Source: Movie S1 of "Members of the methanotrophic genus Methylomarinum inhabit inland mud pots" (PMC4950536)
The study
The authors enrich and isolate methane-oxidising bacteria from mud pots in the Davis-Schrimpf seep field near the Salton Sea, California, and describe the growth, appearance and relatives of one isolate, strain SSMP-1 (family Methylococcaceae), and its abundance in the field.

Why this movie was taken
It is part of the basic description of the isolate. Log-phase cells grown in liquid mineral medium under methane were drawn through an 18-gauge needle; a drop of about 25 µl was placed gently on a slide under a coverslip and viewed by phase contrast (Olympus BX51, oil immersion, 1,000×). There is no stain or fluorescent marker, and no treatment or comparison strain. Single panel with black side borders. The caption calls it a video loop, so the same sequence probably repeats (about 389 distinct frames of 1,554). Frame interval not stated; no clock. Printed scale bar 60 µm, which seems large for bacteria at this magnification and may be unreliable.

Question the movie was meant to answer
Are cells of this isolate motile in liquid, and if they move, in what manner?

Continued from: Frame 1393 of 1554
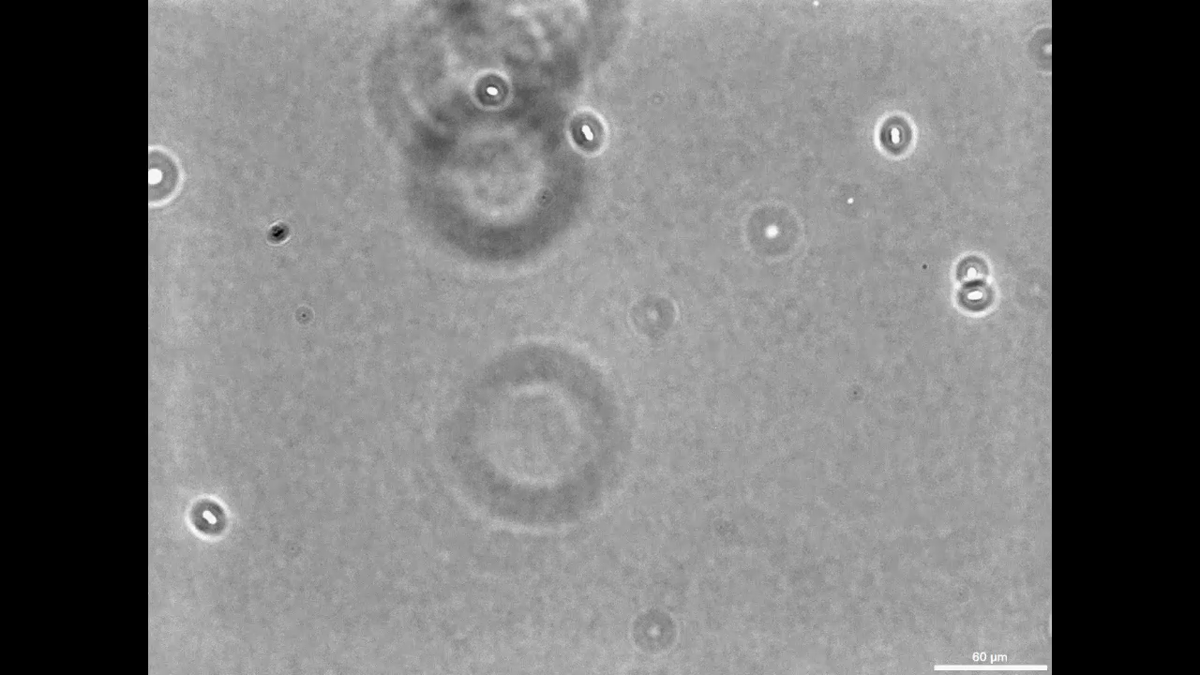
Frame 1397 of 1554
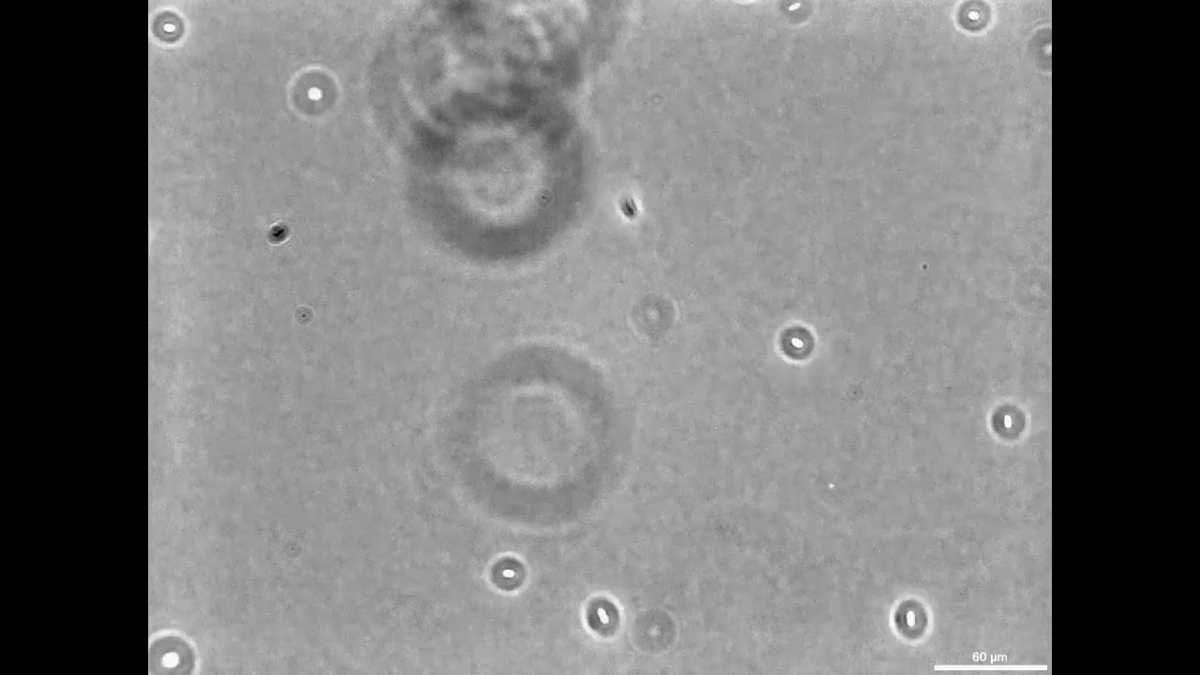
The cells made no collective response here: the second group was replaced all at once by one matching the third field, which is another replay and says nothing new about how many cells swim. Only one picture of this field has been shown so far, so the stillness of the ringed cells cannot yet be read as rest.

The known swimmer is already the streaked cell, alone close to the focal plane, while all the others are bright and ringed. I cannot see it step this time, so its motility rests on the earlier showing. Its streaked look may reflect movement during the exposure, tilt or slight defocus.

The ringed cells differ in ring size: most have narrow rings, but two on the left have wider ones. They probably lie at more than one depth, so not all are on a single glass surface; the wide-ringed pair could be at another surface or suspended.

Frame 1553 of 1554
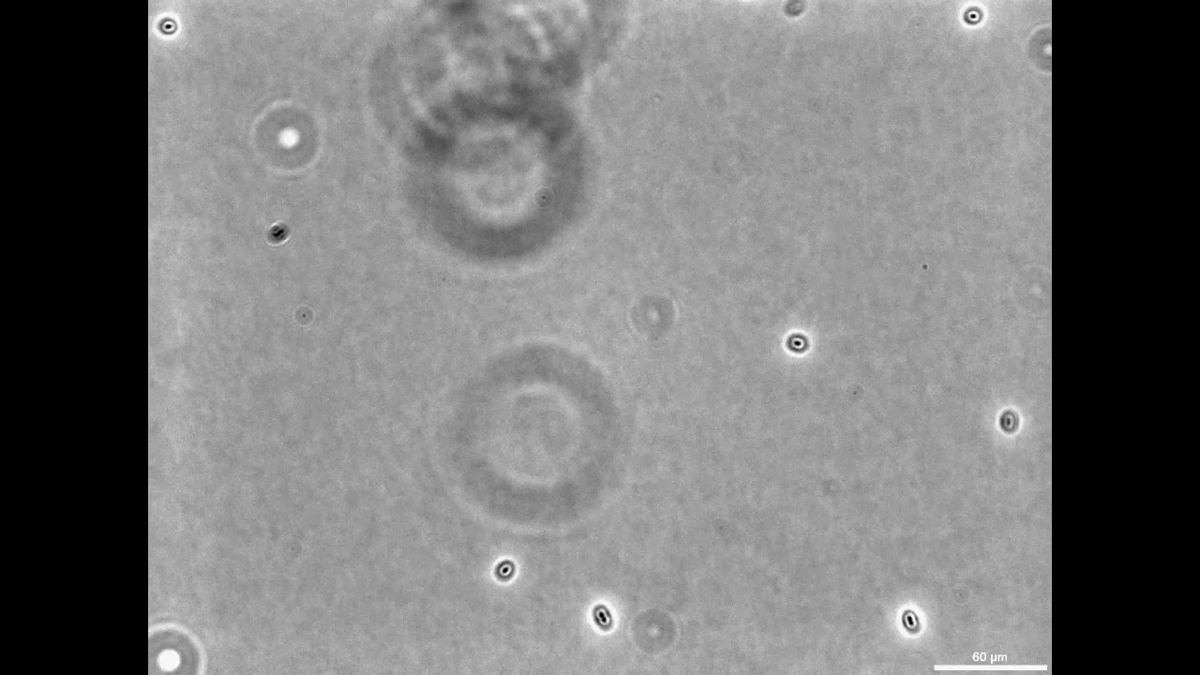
A very small minority of these cells swim through the drop while the rest stay in place. The streaked cell leaves, and its path can be followed: it swims over the lower blurred disc and back, slows at that disc's edge as a crisp dark oval, climbs to a place close to where it began, where it looks nearly round, then darts off toward the top. After a short gap a long dark streak crosses beside the disc and leaves at the left edge; this may be the same cell or a second one, since no more than one is ever visible. The round outline probably shows a cell seen end-on. Runs joined by turning and slower spells, with changes of depth, fit flagellar swimming best, although this replay adds no new swimmer.

As most resting cells come toward focus, the two wide-ringed cells at the left blur further, so focus has moved away from both. One creeps about three and a half cell lengths while the other stays fixed, as expected if weak flow carries a free cell past one stuck to glass. Several resting cells tilt slightly in place, probably by Brownian rocking on loose attachments.

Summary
SSMP-1 cells lived mainly singly, as plump phase-dark ovals. Methane oxidation presumably supplies the energy; in other swimming bacteria, an ion gradient across the membrane drives flagellar motors. Neither motors nor flagella are visible here, but related methane oxidisers mostly swim with a single polar flagellum (PMC6315193), while some members of the family do not move at all (PMC5023254).

The footage shows three main fields, each shown three times along identical paths, so later departures are not independent. Each picture is held for about five frames, so apparent pauses of a few frames are not cell behaviour. In the first field (frames 1–165), most of about eleven cells stayed put in two focal layers, probably near opposite glass surfaces, while an irregular dark cell and a ringed cell swam off on separate paths. In the second (177–349), the middle of three cells made short steps, then swam widely and left over the top. In the third (529–693), one cell swam across the field and back, followed after a gap by the same or a second cell, while one ringed cell crept slowly, probably drifting. Replays ran from about 357, 701, 873, 1041, 1216 and 1396. Shared sliding around 1189–1205 was a stage move; a fourth, crowded field appeared briefly (1207–1213). Simultaneous changes of contrast were refocusing, not cell responses.

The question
Yes: some cells are motile in liquid, and they move by fast, turning, three-dimensional swimming. Their paths can be followed from picture to picture. The best is the second field's swimmer, present as a single moving cell in every picture from its departure to its exit (187–334): its typical step is about six cell lengths and its longest about seventeen, and more than half of its changes of heading exceed a right angle. Two cells moving independently in the first field (5–165) and the doubling back in the third (526–628) agree. Runs alternate with slower spells of short steps, and the change between dark and ringed images shows travel through depth. This fits flagellar swimming better than Brownian motion, steady flow or surface gliding. Pictures are too far apart to tell reversals from gradual turns, and without a frame interval or a reliable scale bar, speed in real units cannot be given.

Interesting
Only one or two cells swim at once among roughly eight to eleven per field. This could reflect mixed motile states, glass adhesion, damage from handling or oxygen and methane limitation. I am confident of the difference in behaviour, not its cause. Tracking many cells on non-stick glass under controlled gases, with flagellar staining, would test it.

Some resting cells are held only loosely. The lower cell of the close pair tilts slowly, then swings by about sixty degrees between two pictures (307–310, replayed later), and a swimmer settles beside a resting cell for several pictures before leaving (130–154). Loose, reversible attachment is plausible, as an early step in colonisation; Brownian rotation could explain part of the rocking. Fast imaging of wild-type, killed and flagellum-deficient cells would separate these.

The two-lobed cell turns about fifteen degrees as a unit, still joined, within the first showing (5–165). It is probably dividing, but could be an attached pair; replay means its lack of separation says nothing about division time. Time-lapse under methane with membrane and DNA stains would decide. A calibrated scale is also needed: the bar implies cells of about 6–8 µm, whereas a related genus, Methylotuvimicrobium, is described as 0.8–3 µm long (PMC6315193).

